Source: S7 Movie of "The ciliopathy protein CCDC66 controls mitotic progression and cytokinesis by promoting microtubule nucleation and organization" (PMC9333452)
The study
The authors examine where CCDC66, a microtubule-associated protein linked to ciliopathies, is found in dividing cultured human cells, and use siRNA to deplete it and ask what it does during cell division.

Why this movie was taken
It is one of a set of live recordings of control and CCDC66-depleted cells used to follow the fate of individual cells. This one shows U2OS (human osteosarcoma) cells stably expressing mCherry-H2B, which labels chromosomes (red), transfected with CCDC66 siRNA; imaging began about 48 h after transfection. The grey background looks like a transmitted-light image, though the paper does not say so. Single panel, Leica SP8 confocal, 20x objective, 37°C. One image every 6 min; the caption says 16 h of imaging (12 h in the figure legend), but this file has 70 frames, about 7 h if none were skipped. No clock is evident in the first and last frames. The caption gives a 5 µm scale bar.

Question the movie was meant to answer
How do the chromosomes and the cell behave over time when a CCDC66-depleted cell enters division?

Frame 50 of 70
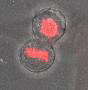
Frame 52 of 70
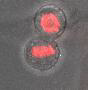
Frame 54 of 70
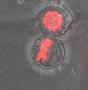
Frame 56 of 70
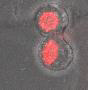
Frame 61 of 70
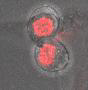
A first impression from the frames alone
A formed metaphase plate turns from edge-on to face-on and stays there without anaphase. Seen: H2B forms a narrow bar by frame 50, swings in the image plane (52 to 54), becomes an oval (56), narrows again briefly, then is a round, dim-centred disc from about frame 62 to the end. The disc is about as wide as the bar was long, which is what one flat plate turned by about 90 degrees would give. The disc's grainier, weaker signal also fits, because a face-on plate puts less chromatin along the light path. Known: adherent cultured cells usually keep the spindle roughly parallel to the substrate. Inference: the cell loses spindle orientation (or its grip on the substrate) after congression, and the spindle ends up nearly vertical. This would be a failure to maintain orientation, separate from failure to align. It needs less special pleading than chromosome scattering, though scattering is not excluded.

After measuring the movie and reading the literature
Aligned chromosome plate turns, then rounds up
In one dividing cell depleted of CCDC66, a bar of aligned chromosomes turned in the image, widened and became a round patch without separating; it may have tilted toward the viewer, but the movie cannot show whether the plate was still intact.

The test that would settle this, a z-stack with a spindle label, is not available, and the one size test that could be run went against a simple rotation. That comes first because the first reader's case rested on size.

When chromosomes line up, they form a flat plate: a bar from the side, a disc from a pole. In one CCDC66-depleted cell a bar formed and then became round. The question is whether the plate turned or came apart.

The shapes are real. For about 40 minutes the bar measured 25.9 by 11.4 pixels and turned one way in the image through about 105 degrees. It then widened in steps, with small re-narrowings at frames 57 and 61, and stayed round from frame 62 to the end without anaphase. A relative threshold agrees, and the neighbouring cell argues against bleaching or focus loss.

The widening phase fits partial tilt. It stays compact and reverses slightly within single frames. One other depleted cell (1 of 5 movies measured as a repeat, S4) widened to 21.3 by 18.0, narrowed again with its long axis kept, and divided. S8 looks similar by eye only. S6 shows a plate splaying apart, which looks different.

The round phase cannot be decided. Its long axis is 11% and its short axis 20% below bar length, its area keeps growing for 48 minutes, and it matches the cell's own rosette before alignment just as well. Clipped red and blur weaken these numbers in ways I could not quantify. Tilt, tilt with loosening, and regression all remain open. Whether the spindle turned inside the cell or the round cell rolled is untested, and no control was held in metaphase.

The source paper shows this cell in Fig 3A as 'nonpersistent metaphase' and describes such cells as plate regression; the figure omits frames 55-68. Its fixed-cell tilt is modest, with no spindle near vertical. The authors also told a reviewer that they saw unstable spindle orientation in live movies and did not measure it live. Elsewhere, spindles that rock and rotate in depth are known after BAG3 loss, and in about 20% of controls there. Rotation after chromosome scattering is known in long metaphase.

What is left is narrow: in this one cell, the reported regression may include tilt of a plate. The original z-stacks mentioned in Methods could test that. Several figures remain unopened because the call budget ran out; Fig 3A, which shows this experiment, was viewed in full.

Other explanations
(a) Plate regression, the authors' reading, 40% for frames 62-70. For: late size matches this cell's own rosette before alignment (23.0 x 21.0) and a ball of the bar's volume (22.6 px); steady spreading. Against: smooth compact outline, unlike the ragged splaying seen by eye in S6; S6 solidity values (0.58-0.91) are not a clean test because a nucleus overlaps, and the S7 bar itself ranges 0.80-0.97. (b) Cohesion fatigue, a possible cause within (a), about 10% overall: no pieces are seen leaving the plate and it had lasted only about 40 min, although spindle rotation after scattering is published. (c) The whole round cell rolling against its neighbour, a cause of tilt and not an alternative to it, about 35% given tilt: the two cells shift and turn about each other; no internal mark tests it. (d) Focus or display artefact, under 5%: the neighbour's shape is steady through frames 50-63, while the lower cell changes. (e) Monopolar collapse, about 5%: no tubulin label.

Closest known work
Nearest: PMC9333452 (opened): same cell, called plate regression; also reports tilted spindles in fixed cells and, in the letter, unstable orientation live. Left as new: only the suggestion that this cell's 'regression' may include tilt. PMC4619738 (opened, passages): BAG3 or HSPB8 depletion in HeLa, live spindle rocking in xy and rotation in z, about 53% of BAG3-depleted against about 20% of control cells, with poles visible; same kind of movement, and its control rate warns against blaming CCDC66 loss from one cell. PMC3149067 (opened, passages): extended metaphase leads to scattering then spindle rotation; with cohesin removal blocked, 35% of cells that kept a plate showed mild rocking only, no full rotation. PMC5603589 (opened, passages): Palladin loss reduces astral microtubules, tilts spindles, prolongs metaphase; tilt measured in fixed cells. PMC6599018: abstract only.

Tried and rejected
Disc diameter equals bar length: measured and rejected as stated. Dim centre and weak grain as evidence for a face-on plate: not specific, the rosette before alignment shows them too. Back-and-forth rocking in the image plane, my earlier wording: withdrawn, the in-plane turn is one way. Plate tilt as an explanation for the whole 'nonpersistent metaphase' class: withdrawn, n = 1 and ambiguous. Bleaching and focus: not supported, neighbour steady. Fixed-threshold artefact: rejected, relative threshold agrees. Signal conservation: not testable, red clipped.

